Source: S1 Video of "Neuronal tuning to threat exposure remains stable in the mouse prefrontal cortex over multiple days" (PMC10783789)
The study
The authors image calcium in pyramidal cells of the medial prefrontal cortex (prelimbic and cingulate) of adult Thy1-GCaMP6f mice, through an implanted 1 mm GRIN lens and a head-mounted 1-photon microendoscope, in the home cage and during repeated tail suspension (TS), an inescapable threat.

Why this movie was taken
It illustrates simultaneous recording of behaviour and calcium in one mouse during TS. Top left: overhead camera; coloured dots are DeepLabCut tracking points (camera, neck, left and right foot; which colour is which is not stated), with a black motion speed trace. Top right: side view, with a printed label for the manually scored state, struggling (active coping) or immobility (passive coping). Bottom, same field of view: raw GCaMP6f signal (left), df/f (middle), and activity of isolated components extracted with CNMF-E (right); brighter means more calcium signal. Acquisition was at 20 Hz; playback speed, recording day, clock and scale bar are not given.

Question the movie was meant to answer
How do the mouse's movement and coping state, and the calcium activity of individual prefrontal cells, vary over time during TS?

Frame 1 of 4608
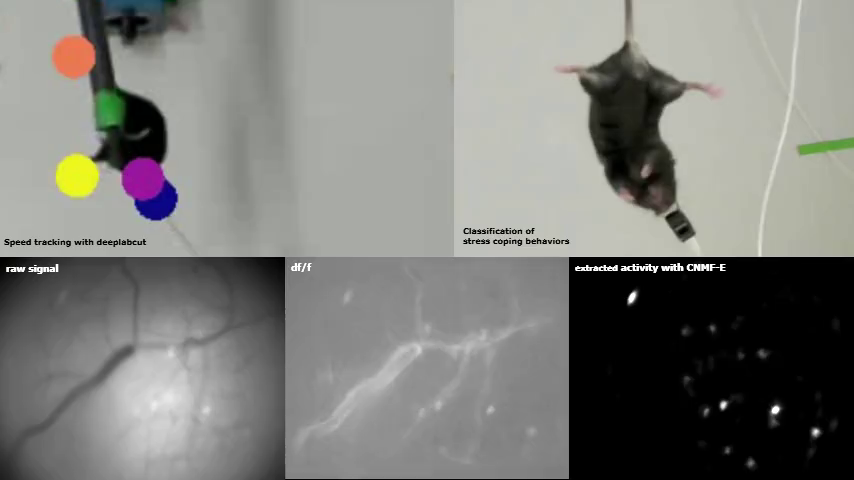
The pyramidal cells of the medial prefrontal cortex are being recorded in a mouse that hangs by its tail and cannot escape. When these neurons fire, voltage-gated channels admit calcium, GCaMP6f binds it and brightens, and the signal then fades over some hundreds of milliseconds, so each flash reports a recent burst of spikes rather than single ones. From other work, prefrontal output to brainstem and limbic targets helps determine whether an animal struggles or becomes passive under threat. The experiment asks how individual cells' activity varies as this mouse moves between those states.

At this moment the mouse hangs head down with its hindlimbs splayed and its trunk bent. No state label or speed trace is present yet, and one posture cannot separate struggling from a pause. A sparse set of cells is already active: roughly fifteen to twenty separate somata are lit in the CNMF-E panel at very different strengths, with one strong cell lying far from the main group, so the population is not firing as a block. Blood absorbs light, making vessels dark in the raw view; their bright outlines in df/f probably reflect altered vessel calibre, blood volume or slight brain displacement since baseline, not neuronal calcium.

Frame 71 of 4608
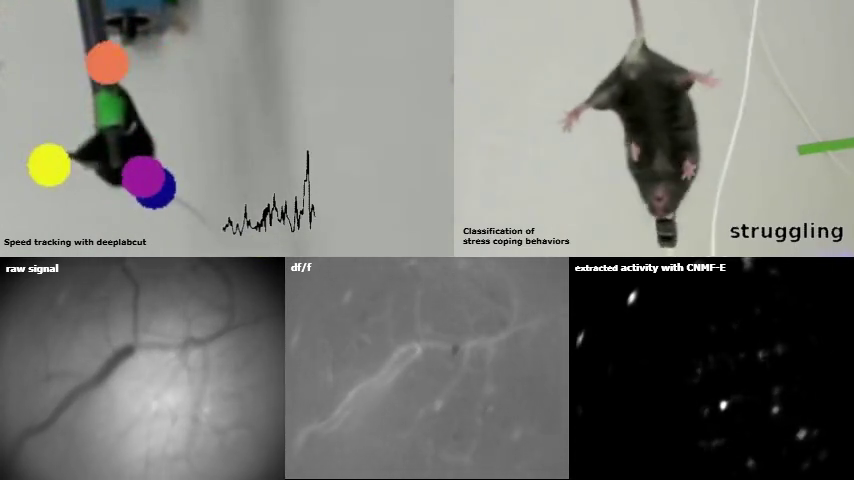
The mouse is now actively coping: it swings its trunk, curls sideways and changes its hindlimb posture. These movements are scored as struggling in most of the interval, with one brief unlabelled moment that need not mean immobility. Speed comes in bursts that grow and end in one peak well above the rest.

The prefrontal population does not brighten as a block with that peak. One strong cell in the main group, lit through most of the bout, has dimmed by its end, while a nearby cell stays bright and another, beside the vessel branch, lights briefly, goes quiet and lights again. The isolated cell remains active. Individual neurons therefore follow different time courses within one behavioural state, probably because they receive different mixes of motor, arousal and threat-related input; a single bout cannot show which signal each follows.

A spot on the vessel branch, next to that flashing cell, starts bright and falls below baseline as struggling gets under way, in the raw signal as well as in df/f. It has no extracted counterpart of its own. It is probably a second cell that loses excitation or is inhibited while its neighbour fires. The df/f background and the vessel outlines fade together and steadily, which fits bleaching or slow baseline change better than effort.

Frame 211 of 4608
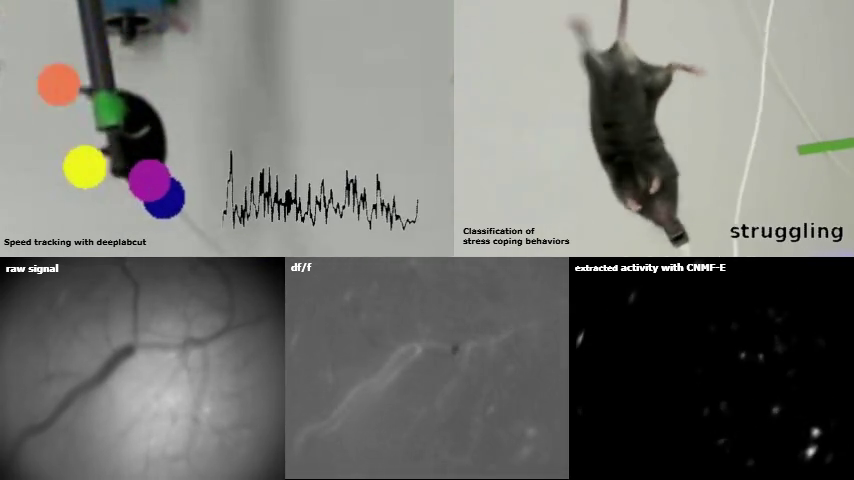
The mouse keeps coping actively, but different prefrontal cells carry the activity as the bout goes on. It bends, curls and kicks under a struggling label almost throughout, broken by one brief immobility label late on. Repeated speed bursts stay below the earlier peak and subside towards the end.

Early on, a cluster in the lower main group lights strongly. It then fades, leaving weaker scattered cells, and almost the whole field goes quiet while the mouse is still curled and labelled struggling. By the end, a different pair at the edge of the main group is bright, and the isolated cell, active for most of the interval, has nearly gone dark. The vessels stay sharp and in place in the raw view, so loss of focus is unlikely to explain this.

The spot on the vessel branch sits at a steady minimum throughout, whichever cells are lit around it. That looks more like a cell held almost silent during effort than like a passing shadow.

Struggling therefore does not require steady firing of one set of these cells. Shifting excitatory input, local inhibition or spike adaptation could each produce the turnover; particular movements may also recruit particular cells, which this single bout cannot test.

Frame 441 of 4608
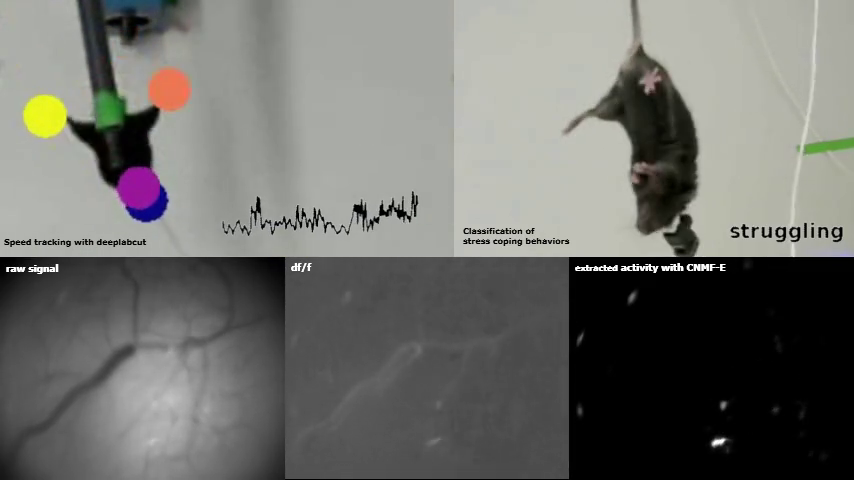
The mouse gives up its first struggle, hangs passively, then resumes active coping. As speed subsides, its trunk straightens under an immobility label. It then turns and makes a brief speed peak still scored as immobility, which may be passive swinging or a small adjustment. A short curl is scored as struggling, the label lapses, and then speed climbs in a sustained way as the mouse curls and extends under a struggling label.

The prefrontal cells do not simply switch off with the body. Several somata in the main group are lit as movement dies down. Activity then thins, but single cells still flash strongly in the pause, including one near the vessel junction that does so twice, before nearly the whole field goes quiet. The short curl finds only scattered, mostly weak cells. One lower cell lights strongly just afterwards and returns repeatedly in the sustained bout, when cells far from the main group also brighten. It therefore follows the first scored effort, which fits input that builds with movement or renewed arousal, but one transition cannot show what drives it.

The spot on the vessel branch, held dark through the first struggle, becomes bright once the mouse is immobile, in raw signal and df/f alike. This supports a cell released from inhibition or newly excited when effort stops. It dims at the short curl but stays lit in the sustained bout, so effort does not always silence it.

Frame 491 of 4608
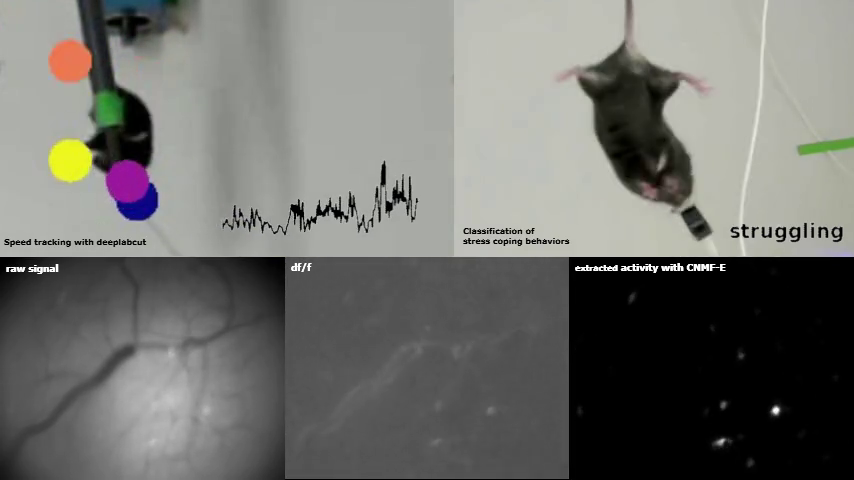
The mouse intensifies its active coping, and a small set of prefrontal cells alternates beneath it rather than growing as a block. The animal swings far off vertical, curls its trunk, straightens and bends again, labelled struggling apart from one brief unlabelled moment, while speed climbs to its highest peak of this bout and stays raised afterwards.

The lower cell that lit just after the first renewed effort keeps reappearing, strongest around the speed peak and weaker by the end. A cell beside the vessel branch brightens early, then fades. Another, at the side of the main group, is lit early, weak near the peak, and returns twice, ending as the brightest cell. Cells low in the group show up near the peak, while the isolated cell wanes and recovers.

Repeated return of the same cells suggests recurrent input, probably tied to individual efforts or sensory feedback from swinging, on top of any lasting coping signal. The sharp, stationary vessels argue against head motion generating these flashes.

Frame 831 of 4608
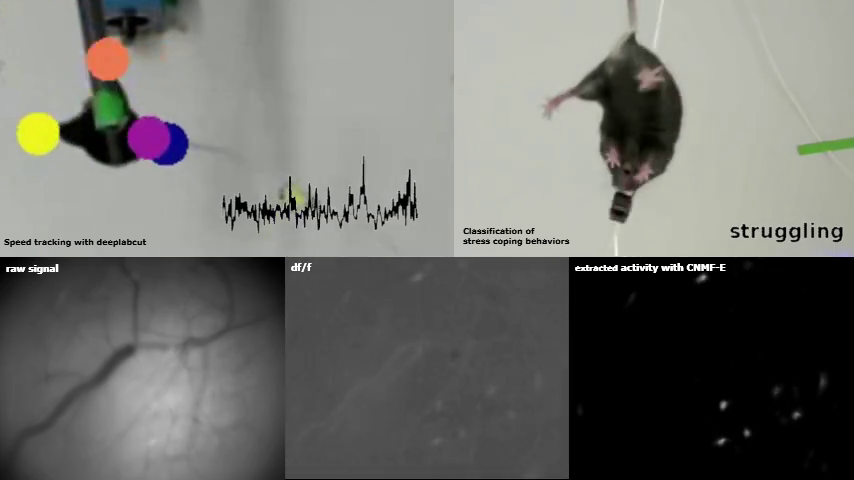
The mouse stops struggling, makes two brief efforts and then starts a longer bout, and the prefrontal population is much more active in that bout than in the pause. As speed decays into immobility, only a few cells stay lit, including one at the far edge of the main group. The field is almost dark at the first short effort labelled struggling and stays so when immobility returns; the second short effort finds one clearly lit cell.

Once speed stays raised, many scattered somata are lit, including cells beside the vessel branch. Activity then shifts to a strong cluster low in the main group and a cell at the field's edge. By the end, the mouse is curled and still struggling, but fewer, weaker cells are active.

The weak response around the short efforts suggests that movement onset alone does not reliably recruit these cells; sustained effort or arousal probably adds input, although calcium lag could hide a brief response.

The spot on the vessel branch does the opposite of the population: it is at its brightest in the quiet pause and weaker in the long bout, though it does not fall below baseline there as it did in the first struggle. This fits a cell favoured by passivity, with effort suppressing it to a varying degree.

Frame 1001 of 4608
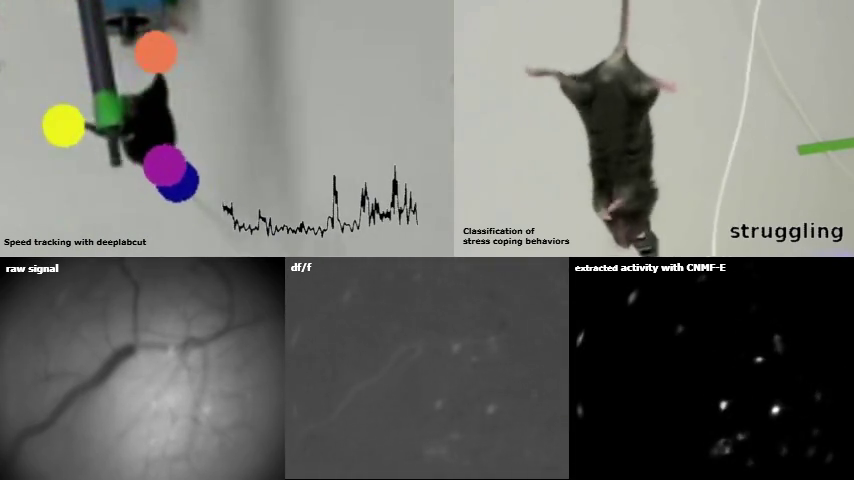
The mouse lapses into passive coping and then recovers active coping, and the prefrontal population thins and refills with it, though a few cells fire strongly in the pause. While the mouse is still curled and struggling, cells low in the main group are bright, and several stay so into the first moments of immobility before fading. With the body nearly still, a cell near the vessel junction flashes twice, the first time as by far the brightest, and a cell at the field's edge stays bright through much of the pause. These signals cannot be explained by vigorous movement at that moment; they may follow threat appraisal, internal state or spontaneous network input.

The first new speed spike, a curl scored as struggling between immobility labels, finds only weakly lit cells, with one lower cell brighter just afterwards. As effort repeats under a struggling label, a few weak cells appear, then many scattered ones, including distant cells at the field's edge. This supports recruitment that builds over repeated effort or arousal, with calcium lag contributing.

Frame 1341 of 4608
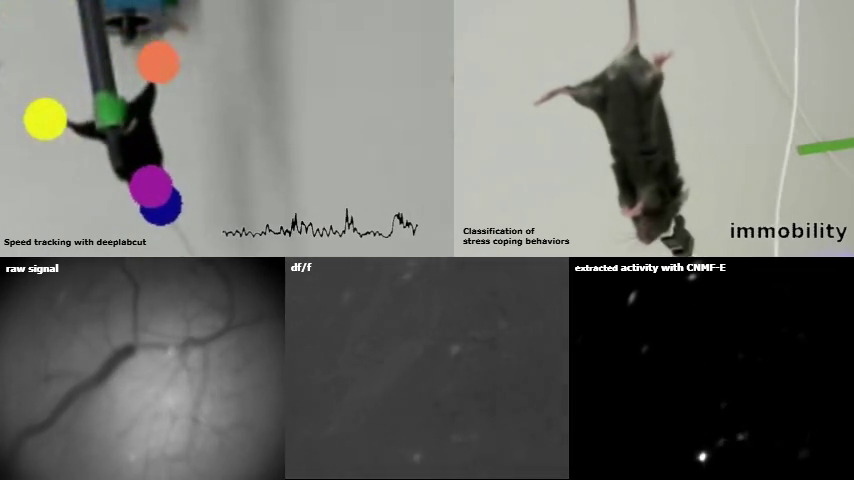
The mouse gives up the struggle and settles into passive coping, while prefrontal activity shrinks from many scattered cells to a few, dominated by one. Speed subsides into an immobility label and the trunk hangs nearly straight; later small speed bumps, scored as immobility or left unlabelled, probably reflect swinging or slight adjustments.

A few cells from the struggle stay lit into early immobility and then fade. Cells beside the vessel branch and near the junction light while speed is nearly flat, as one near the junction did in the previous pause, and a cell at the field's edge also flashes more than once. A cell low in the field next becomes the brightest. It fires in repeated flashes through the rest of the pause and falls nearly dark between them. Its matching spot in df/f argues against an extraction artefact. GCaMP6f decays quickly, so this probably reflects repeated bursts of spikes rather than steady firing, perhaps from recurrent excitation or input tied to passive coping; one pause cannot establish such tuning.

The spot on the vessel branch is bright through much of this long pause too, again without an extracted counterpart, which adds to its association with passivity.

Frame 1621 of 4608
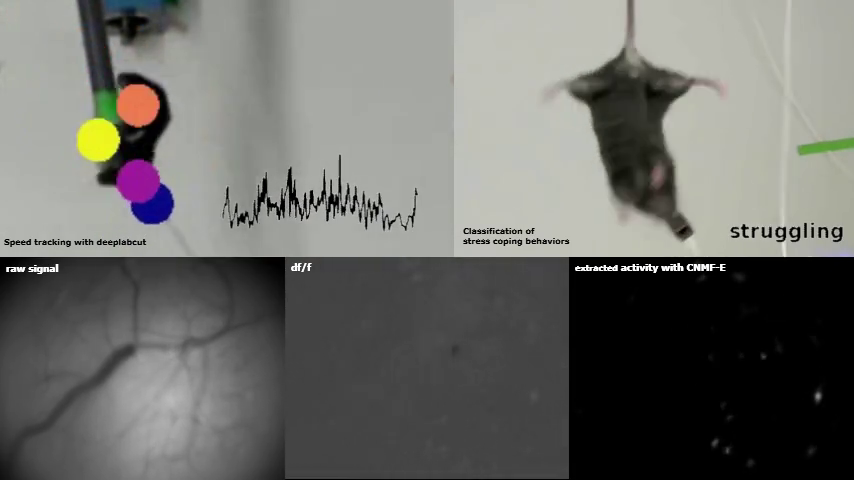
The mouse leaves passive coping in two struggles separated by a short pause, the second long and vigorous, and prefrontal activity passes between cells instead of following effort. The first speed burst is scored as struggling while the trunk bends; speed then falls under an immobility label and the field goes almost dark. Struggling returns with a curl, and speed stays high, dips late while the label lapses, and rises again.

The low cell that dominated the earlier pause goes dim as the first struggle starts and stays so in the second pause, then is strong at the onset of the second struggle. This weakens my suggestion that passive coping drives it. Another low cell lights with the first burst. Later other low cells brighten, then cells by the vessel branch and junction, and finally several scattered, mostly weak cells as speed dips.

The spot on the vessel branch is bright in the short pause, sits at a flat minimum while effort is vigorous, and brightens twice late in the struggle as speed falls off. Its raw signal does the same, so the change is not made by baseline normalization; the cell probably falls nearly silent through inhibition or lost excitation. Its extracted neighbour lights at the same late moments, so the two can share input.

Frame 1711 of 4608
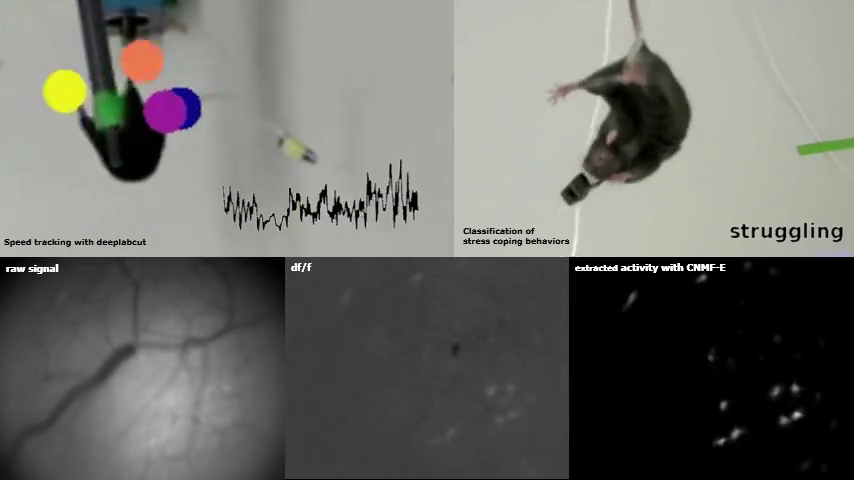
The mouse sustains active coping, and its prefrontal cells move from sparse, changing activity to a joint burst late in the bout. It hangs extended with hindlimbs splayed, then curls repeatedly, labelled struggling apart from one brief gap. Speed rises late into a run of high peaks.

Distant edge cells light while the trunk is extended. A pair low in the main group follows, then a single strong cell lower down, and then the field is nearly dark although the mouse is tightly curled. The same pair returns when the mouse curls again in a closely similar posture, and remains lit as many low cells brighten together around the high-speed run. Particular movements or their sensory feedback may recruit that pair, though two matches could be chance. Stronger shared excitation, perhaps from effort or arousal, probably drives the joint burst.

The spot on the vessel branch stays below baseline in df/f throughout, even during the burst, and its raw signal is equally low. That fits lasting suppression of one cell while its neighbours are excited.

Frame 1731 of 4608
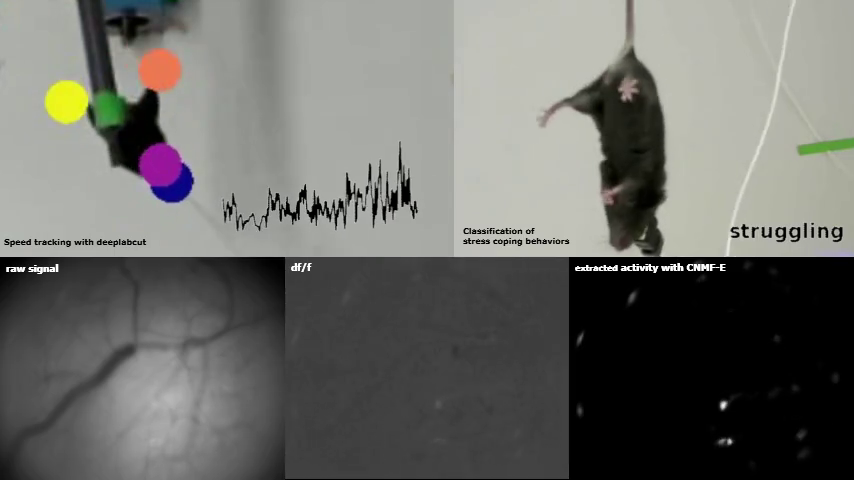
The mouse releases its tight curl in one fast movement and then slows, while the prefrontal joint burst collapses to a few cells. The trunk swings out straight, giving the highest speed peak of this bout, and speed then drops to a low level with the struggling label still on.

Most cells of the burst have already dimmed at that peak, and no new burst follows by the end. Peak speed alone therefore does not recruit this population; shared excitation probably ended with the curl or the build-up of effort, leaving GCaMP6f signal to decay.

Some cells diverge from this decline. A pair at the bottom of the group brightens as the body extends and stays lit, a neighbour above it strengthens afterwards, and cells at the far edge appear last. Different input during extension could sustain them.

The dark spot beside the vessel branch becomes fainter in df/f, which suggests that the cell is returning toward baseline as its suppression eases.

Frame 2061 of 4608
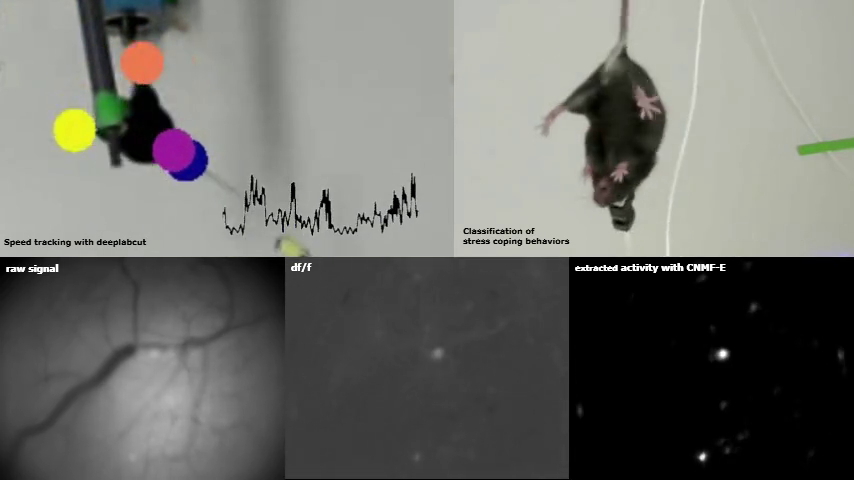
The mouse gives up its long struggle for passive coping and then breaks the pause with a series of short efforts, while its prefrontal cells hand over activity rather than simply switching off. Speed decays to nearly flat with the trunk extended. Brief struggling and immobility labels then alternate as the mouse curls, extends and kicks, and a longer struggle ends in a tight curl as the label lapses.

Two neighbouring low cells are strong as passivity begins; the field then goes almost dark, and several low cells light while speed is flat. As movement returns, a cell at the bottom of the field fires strongly, goes quiet for a time and returns at the final curl, probably through recurring excitatory input.

The spot on the vessel branch follows these alternations closely. It brightens in immobility, turns dark in most of the short efforts, is bright again in the pauses between them, and is dark at the final curl. Repeated reversal at this pace argues against slow baseline drift and fits a cell inhibited, or deprived of input, during effort. Its extracted neighbour flashes on a different schedule. At the curl, a third cell a little farther away becomes the brightest in both df/f and CNMF-E, showing how locally activity can differ.

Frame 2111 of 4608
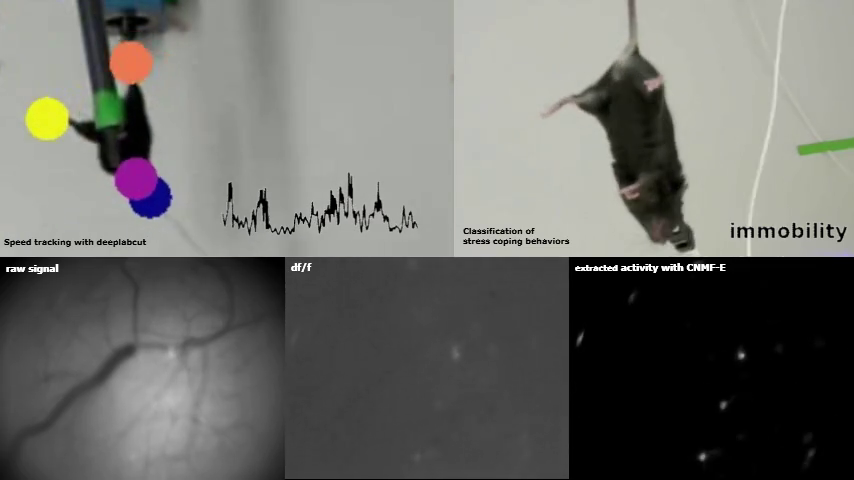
The mouse ends its run of efforts with one more short struggle and then returns to passive coping, while its prefrontal cells keep handing activity on at a moderate level. Its curl opens into a brief struggling label with the hindlimbs spread; the trunk then hangs extended under immobility as speed falls, after one more spike, to small bumps, probably residual swinging.

The cell that dominated at the curl goes dark once struggling is labelled, so its activity does not persist through the effort. A cell above the vessel branch is lit then, and as immobility begins a close neighbour of the silenced cell flashes and fades. A cell in the middle of the group is strong between the efforts, weaker during the struggling label and strong again in immobility, so neither effort nor passivity alone explains its input.

By the end, two adjacent sources beside the vessel branch are bright together in df/f. The lower one has a matching CNMF-E component; the upper one is the spot that darkened during struggling, and it has none. They differ at other moments, so they are probably two cells, the upper released from suppression as effort ends and the lower newly excited.

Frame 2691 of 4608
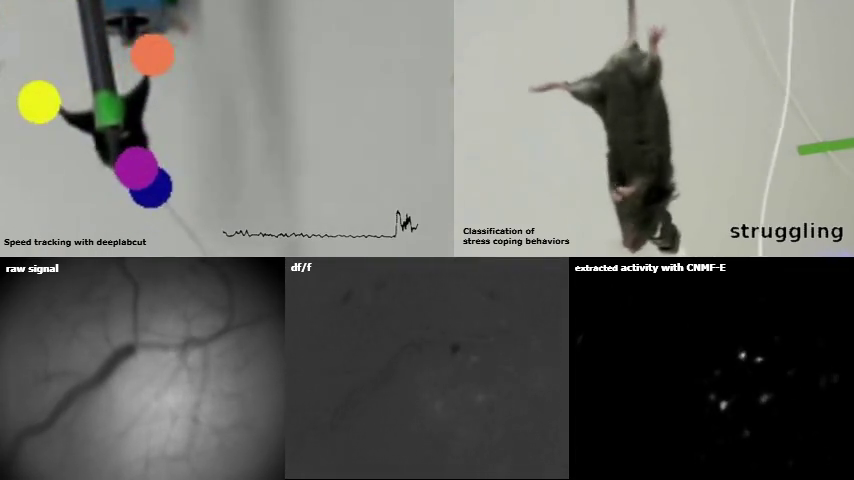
The mouse stays mostly in passive coping, makes one short effort in the middle, then abruptly resumes active coping, and its prefrontal cells go from sparse activity to a joint response. Speed shows small bursts, the largest of the early ones scored as a brief, interrupted struggle, followed by regular, shrinking ripples that fit passive pendulum swinging.

The field is almost dark early in this pause. Many cells then brighten together for a moment while speed is still low, shortly before the short struggle, so shared excitation can precede visible effort. Later one cell in the main group flashes again and again through the long flat stretch, with other low cells firing between its flashes. Passivity therefore has some recurrent members here, although the active set still changes.

When speed finally jumps and struggling is labelled, several scattered cells are lit although the effort is modest. Shared arousal or motor-related input probably recruits them quickly, so recruitment need not build over repeated effort, as I suggested earlier.

The spot on the vessel branch turns dark at both struggles and is mostly brighter between them, which fits suppression during movement. The extracted cell beside it lights at the second onset while the spot is dark, so neighbours diverge here rather than the brain shifting as a whole.

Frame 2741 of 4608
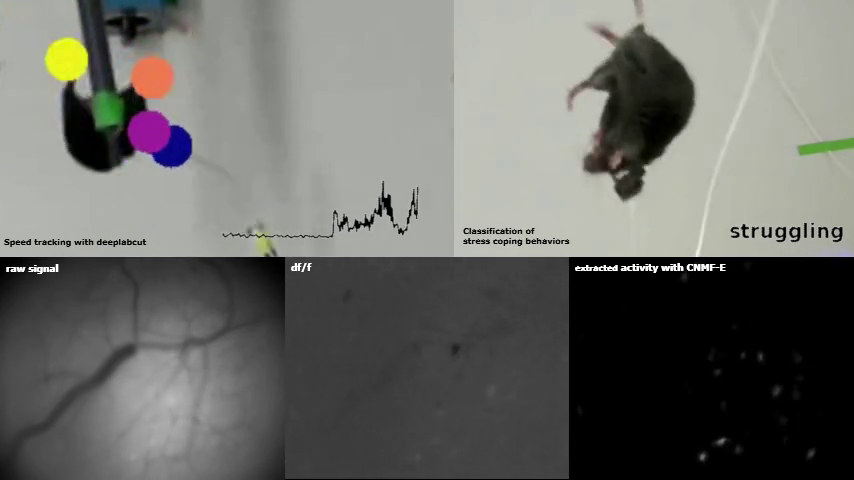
The mouse escalates its active coping, and its prefrontal cells again take turns. It bends sideways, extends, bends again and ends tightly curled, labelled struggling throughout, while speed climbs to a peak, dips and rises again.

A cell above the vessel branch flares at the first bend and stays bright through the second, deeper one, joined by a neighbour. Both signals are weak once the trunk extends, and most of the field is dim although speed is rising. This again separates recruitment from speed. When the mouse curls, cells low in the main group light and are stronger by the end. Low cells also lit during an earlier tight curl, which modestly supports posture-linked motor or sensory input, though effort rises too.

The dark spot on the vessel branch persists across all these postures, while the extracted cell just below it becomes the brightest in the field during the second extended bend. The two are adjacent sources, so a cell firing strongly sits beside one that stays nearly silent. That contrast argues for cell-specific inhibition or loss of input rather than a shadow over the whole region.

